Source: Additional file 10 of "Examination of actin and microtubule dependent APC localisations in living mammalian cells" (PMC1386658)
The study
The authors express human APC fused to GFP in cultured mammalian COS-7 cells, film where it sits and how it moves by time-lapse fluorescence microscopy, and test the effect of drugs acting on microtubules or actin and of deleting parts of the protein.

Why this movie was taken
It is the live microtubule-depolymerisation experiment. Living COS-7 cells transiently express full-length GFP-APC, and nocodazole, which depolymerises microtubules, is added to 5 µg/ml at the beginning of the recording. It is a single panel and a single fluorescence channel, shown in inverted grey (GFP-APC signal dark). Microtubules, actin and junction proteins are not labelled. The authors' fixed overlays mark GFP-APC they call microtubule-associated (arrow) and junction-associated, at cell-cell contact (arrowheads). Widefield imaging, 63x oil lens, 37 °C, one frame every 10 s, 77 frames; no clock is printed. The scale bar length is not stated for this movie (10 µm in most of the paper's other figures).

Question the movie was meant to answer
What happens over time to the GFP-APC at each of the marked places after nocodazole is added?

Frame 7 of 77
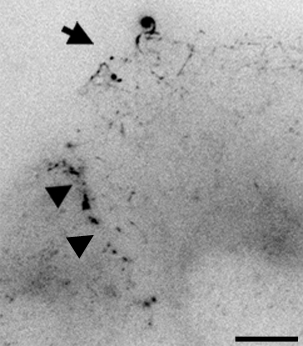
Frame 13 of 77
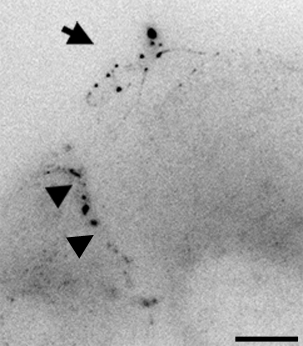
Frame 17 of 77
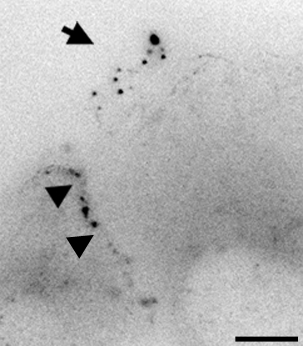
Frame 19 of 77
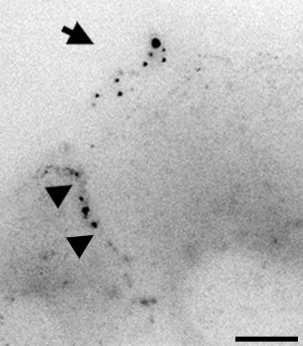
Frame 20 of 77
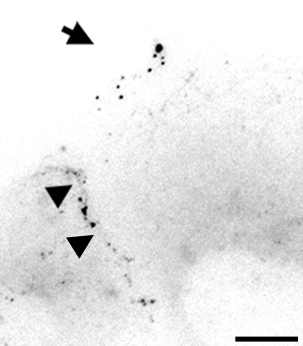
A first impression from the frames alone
A bent APC filament closes into a narrow loop, then breaks into separate round beads along roughly the same contour. An APC-decorated filament bends into a hairpin or loop (frames 7-11). It then becomes discrete granules with faint tails (frames 13-16), several lying on or near the former outline. If APC only rode shrinking ends, it should collect at one or two tips; several beads suggest break-up along the length. One possibility is that an APC coat loses its support and beads up, as reported for other microtubule-coating condensate proteins. Breakage of the polymer at several points, with APC kept on each piece, is another. The bending just before break-up also suggests that the filament is compressed as the margin moves in. Lattice-wide beading during depolymerisation is not anticipated by the question asked of the movie.

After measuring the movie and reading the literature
APC dots appear stepwise along a looped filament
After a microtubule-dissolving drug, one looped filament coated with APC turned into a row of dots over about 40 seconds, probably because a shrinking end gathered APC and dropped some of it along the way, although the filament itself was not labelled.

The main limit comes first: tubulin is not labelled, frames are 10 s apart, and there is one live nocodazole movie. What happened to the polymer is inferred.

About two minutes into nocodazole, APC-coated filaments at the free margin of this COS-7 cell give way to round dots. The first reader proposed that one filament bends into a loop and breaks up along its length. The loop at frame 11 and the dots of frames 12-15 near its outline are real. Two parts fail: the loop cannot be traced to one filament through frames 7-10, and two obvious dots pre-date it.

The order of events bears on mechanism. If the whole coat beaded up, dots should appear together. On the outer arm one new dot appears at frame 12 and others in the next two frames. The line is empty behind the brightest dot while filament remains ahead of it: ahead exceeds behind in 6 of 7 measurements on three filaments in frames 12-14, four of them clean. An upper-arc dot travels along its filament and stops. This fits a shrinking end that gathers APC and sheds some, so the premise that end-riding must leave only one or two dots does not hold.

Several measurements go against a single front. Radial frame 12 shows no one-sided tail. The inner arm fades before such a front would reach it. Two dots appear together in frame 14. A weak frame-11 maximum lies about 3 px from the first new dot. The steady front of 12.7 um/min depends on peaks chosen afterwards. I put end-riding with shedding at 60%, with breakage at several points and pre-existing clusters close to equal behind it.

The source paper already describes, without drug, APC on shrinking tips, partial deposition and sweeping-up of puncta; S2, S4 and S5 look consistent but were not measured. It does not discuss the nocodazole sequence, though Fig 7E prints the dots at 2 min. Later work also finds APC on shrinking ends.

In S12, under cytochalasin D and without nocodazole, one filament zigzags, curls into a loop and becomes a cluster of dots (frames 72-81). Blobs seem to sit along that loop before it resolves. So similar beading can occur without nocodazole; whether buckling or edge retraction causes it is untested.

The dots are genuine and most likely a known APC behaviour seen under drug. Only the looped case, n=1 here and n=1 in S12, is undescribed in what I read.

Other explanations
1. Breakage at more than one point, with shrinkage from each new end: about 18%. For: early loss of the inner arm, two beads at once in frame 14, and the S12 loop without one visible front. Against: empty behind and filament ahead at arm frame 12 and arc frames 13-14. Shrinkage within 10 s after a break could look the same.
2. Pre-existing clusters exposed as the signal between them fades: about 17%. For: uneven filament in frames 6-7 with maxima at (92,77), (98,71), (103,64); weak frame-11 maxima at (100,77) and (93,84); two beads pre-date the loop; beads on a string are described for S5. Against: the frame-12 bead is about three times brighter than the frame-11 maximum (123 against 40), and the arc bead travels.
3. Liquid-like beading of the whole coat at once: about 4%. For: round beads on the contour; S12 shows several blobs on one loop. Against: no simultaneous onset in the main movie. Bead spacing was not tested.
4. Focus, bleaching or display change: about 1% as the whole cause. The loop is replaced by brighter, sharper beads. But bead (115,64) drops from 114 to 80 grey levels at frame 16, so focus may change at that frame.
Compression by the retracting margin may explain the bending: beads drift about 0.7 px in x and 1.2 px in y per frame. Bent filaments are already present in frame 1 and in S1, and a causal link to beading is untested.

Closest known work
Nearest: PMC1386658 (the source, opened). Same protein and cells; tip-riding, sweeping-up and partial deposition on shrinking microtubules. Left as new: only that several dots appear in turn along one loop under nocodazole, and that a similar loop beads without it in S12.
PMC11617872 (opened, keyword passages): APC often tracks growing and shrinking plus ends in LLC-PK1 cells; a short APC accumulates on shrinking ends in vitro. No beads left along a path in the passages read. It cites Kita 2006 and Baumann 2022 for shrinking-end tracking; neither was found in the search, and neither was read.
PMC9859758 (opened, keyword passages): the yeast Kar9 condensate persists on shrinking ends, and puncta remain near spindle poles after nocodazole. Other protein, no row of beads.
PMC6959270 (search abstract only): TPX2-tubulin co-condensation on microtubules. A paper on hydrodynamic beading was sought and not found.

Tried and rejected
Simultaneous beading of the main outer arm: not supported by the contour kymographs. Position on the outline as proof: weak (30% of random points within 3 px). Linear front (r=0.996): kept only as a description, since peaks were chosen afterwards. The random-path background null (mean 101, SD 135, probably crossing the arrow overlay) was dropped, so the tail measurements have no valid null; an earlier run printed nothing. Conservation of APC from filament to bead: not claimed; loop-region signal falls from 11049 to 8475 in frames 11-15 and the beads clip. S12 component count: failed, because the cluster merges into one component; the S12 repeat rests on viewing and local maxima. Not run: bead-spacing test, measurement of S2, S4 and S5, S3.

